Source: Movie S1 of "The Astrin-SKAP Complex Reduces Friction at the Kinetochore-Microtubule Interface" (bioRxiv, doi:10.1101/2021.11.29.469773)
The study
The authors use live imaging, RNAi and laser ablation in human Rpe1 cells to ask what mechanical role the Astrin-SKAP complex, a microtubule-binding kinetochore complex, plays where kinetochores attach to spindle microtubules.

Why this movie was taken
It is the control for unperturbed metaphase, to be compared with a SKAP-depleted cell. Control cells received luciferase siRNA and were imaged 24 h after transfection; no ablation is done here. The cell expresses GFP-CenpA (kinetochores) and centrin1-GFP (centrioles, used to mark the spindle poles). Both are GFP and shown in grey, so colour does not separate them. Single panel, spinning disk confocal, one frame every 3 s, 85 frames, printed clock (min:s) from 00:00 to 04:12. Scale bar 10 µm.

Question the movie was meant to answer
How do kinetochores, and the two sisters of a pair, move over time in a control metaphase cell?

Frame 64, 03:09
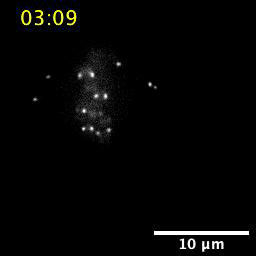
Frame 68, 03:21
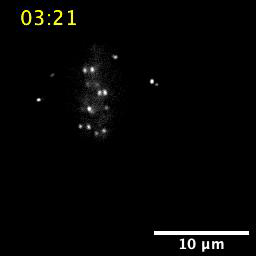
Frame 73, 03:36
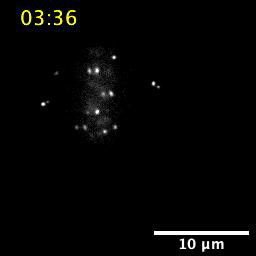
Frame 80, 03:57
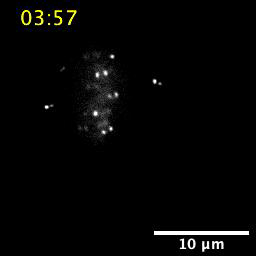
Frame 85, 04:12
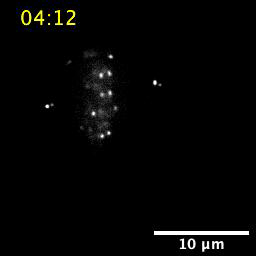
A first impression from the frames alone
Tension falls in several pairs at once and stays low while the spindle shortens. Seen: between 03:12 and 03:21 spacing drops together in the upper pair (about 1.3 to 0.8 µm), the central pair (about 0.95 to 0.6 µm) and the outermost lower pair (about 1.1 to 0.8 µm). These pairs were not all moving the same way. The upper pair stretched to about 1.3 µm in earlier runs, but afterwards it moves at only 0.75-0.9 µm. Pole separation stays near 12.0-12.1 µm until 03:21, then falls to about 11.6 µm by 03:42, mostly because the bright-centriole pole moves inward. Known: sister spacing reports pulling force. Inference: a spindle-wide loss of tension, for example a change in k-fibre length, flux or cortical pulling, may sit on top of the independent switching of each pair. The relaxation seems to come before most of the shortening. One lower pair keeps about 0.88 µm spacing, and the outermost pair restretches to 1.4 µm at 03:42, so any effect is incomplete. Tilt of that pole is a strong alternative, because its second centriole comes into view by 03:36.

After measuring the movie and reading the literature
Shared tension dip, probably ordinary pair breathing
In one cell, two of three well-tracked chromosome pairs relaxed together as the spindle began to shorten, but one re-stretched within 20 s and the third never relaxed, and the same two pairs had dipped together earlier with spindle length unchanged; the movie also proves to be the tail of the paper's kinetochore-ablation movie.

The distance between sister kinetochores rises and falls as a pair oscillates, so a dip in one pair is routine. The question is whether several pairs lost tension together because the spindle changed. The decisive tests, 3D pole tracking and many control cells, cannot be run here: this is one event in one cell.

Seen: between frames 64 and 68, 2 of 3 well-tracked pairs relax, the upper from 1.25 to 0.76 µm and the central from 0.97 to 0.55 µm. Pole separation falls from 12.2 µm (frame 66) to 11.7 µm (frame 75), mostly by inward movement of the left pole. The upper pair stays below 0.93 µm to the end.

The central pair is back at 0.93-0.95 µm by frames 74-77 with the spindle still short. The inner lower pair is 0.84 µm before and after. The faint outermost pair dips, but its later 'restretch' is probably a different pairing. The left pair has lost a sister.

At frames 28-35 the upper and central pairs relaxed equally deeply, and the left pair too, with pole separation flat. After detrending, mean spacing does not follow pole distance (r = 0.11, p = 0.12) or its rate of change (r = 0.09, p = 0.27). The upper pair reverses as it collapses and the central pair stalls, as known switching behaviour would predict.

Against this reading: undetrended spacing and pole distance correlate (r = 0.20, one-sided p below 0.01, two-sided 0.09). Upper and central joint drops exceed shifted controls (p = 0.012), though not when frames 61-85 are removed (p = 0.14). The upper pair's low run is its longest. The early spindle shortening is a clean control for the central pair only, because the others were out of focus. My test that spacing peaks align with switches was not significant.

Tilt alone would need a 3.5 µm depth change while both poles stay bright, assuming single-plane imaging, which Methods do not state.

One unexpected fact matters more. Movie S1 frames 1-4 match frames 26-29 of Movie S5, the control kinetochore-ablation movie, 4 of 4 at one fixed offset (r = 0.87). S1 begins 66 s after ablation, and the faint left spot is the surviving sister. Pole separation peaked at 12.9 µm near 63 s after ablation and then declined. Whether ablation caused the shortening is untested. The passages read do not mention the overlap, and it weakens S1 as an 'unperturbed' example.

The paper does not show cross-pair synchrony or spindle length in what I examined. Verdict: coincident breathing over a separate slow shortening, about 65%.

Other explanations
1. Spindle-wide tension loss (k-fibre, flux or cortical change): about 12%. For: U stays low while poles approach; undetrended correlation. Against: 1 of 3 pairs unaffected, 1 recovers, earlier dip without shortening, no detrended correlation.
2. Tilt producing both: about 6%. Against: 12.21 to 11.71 µm by tilt alone needs 3.5 µm relative pole depth, yet both poles are bright at f68 and f74-76; a 4% foreshortening cannot give a 40% spacing drop; the second left centriole was already visible at f1 and f17-22. Single-plane imaging is inferred, not stated. Tilt of single pairs is not excluded.
3. After-effect of kinetochore ablation on the pole shift: about 10%. A lone kinetochore moves from 2.75 to 5.23 µm from the left pole over f64-85. Coincidence in one cell; cause untested.
4. Neighbour coupling of U and C: about 7%. The excess of joint drops depends on this event.

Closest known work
Nearest: PMC4764575 (opened, passages). Same: inter-sister distance relaxes around directional switches, and relaxes over the whole run after trail-first switches. Differs: no cross-pair dip or pole distance in the passages read.
PMC12935310 (opened, passages). Same: RPE1 breathing (44 s period, median K-K 1.04 µm), K-fibre forces typically falling towards anaphase, and neighbouring kinetochores cited as correlated. Differs: population trends over minutes.
Left as new: only the timing coincidence of a 2-pair dip with spindle shortening in one cell, which is not shown to be more than chance.
PMC4664287, PMC10348741: search openings only, not opened.

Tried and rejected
- Mean spacing against pole distance and its rate, raw and detrended: only the raw one-sided test is significant.
- Pairwise zero-lag correlations: U-C 0.28 (p 0.10), U-L -0.03, C-L 0.22, U-I -0.44, C-I -0.38.
- Early shortening (f1-20) as a negative control for all pairs: rejected, U and L defocused in f9-15; kept for C only.
- Outermost pair through f85: identity changes at f70-73.
- Tilt as sole cause of shortening.
- Peak-to-switch timing: not significant.
- S2 for repeat: not trackable.

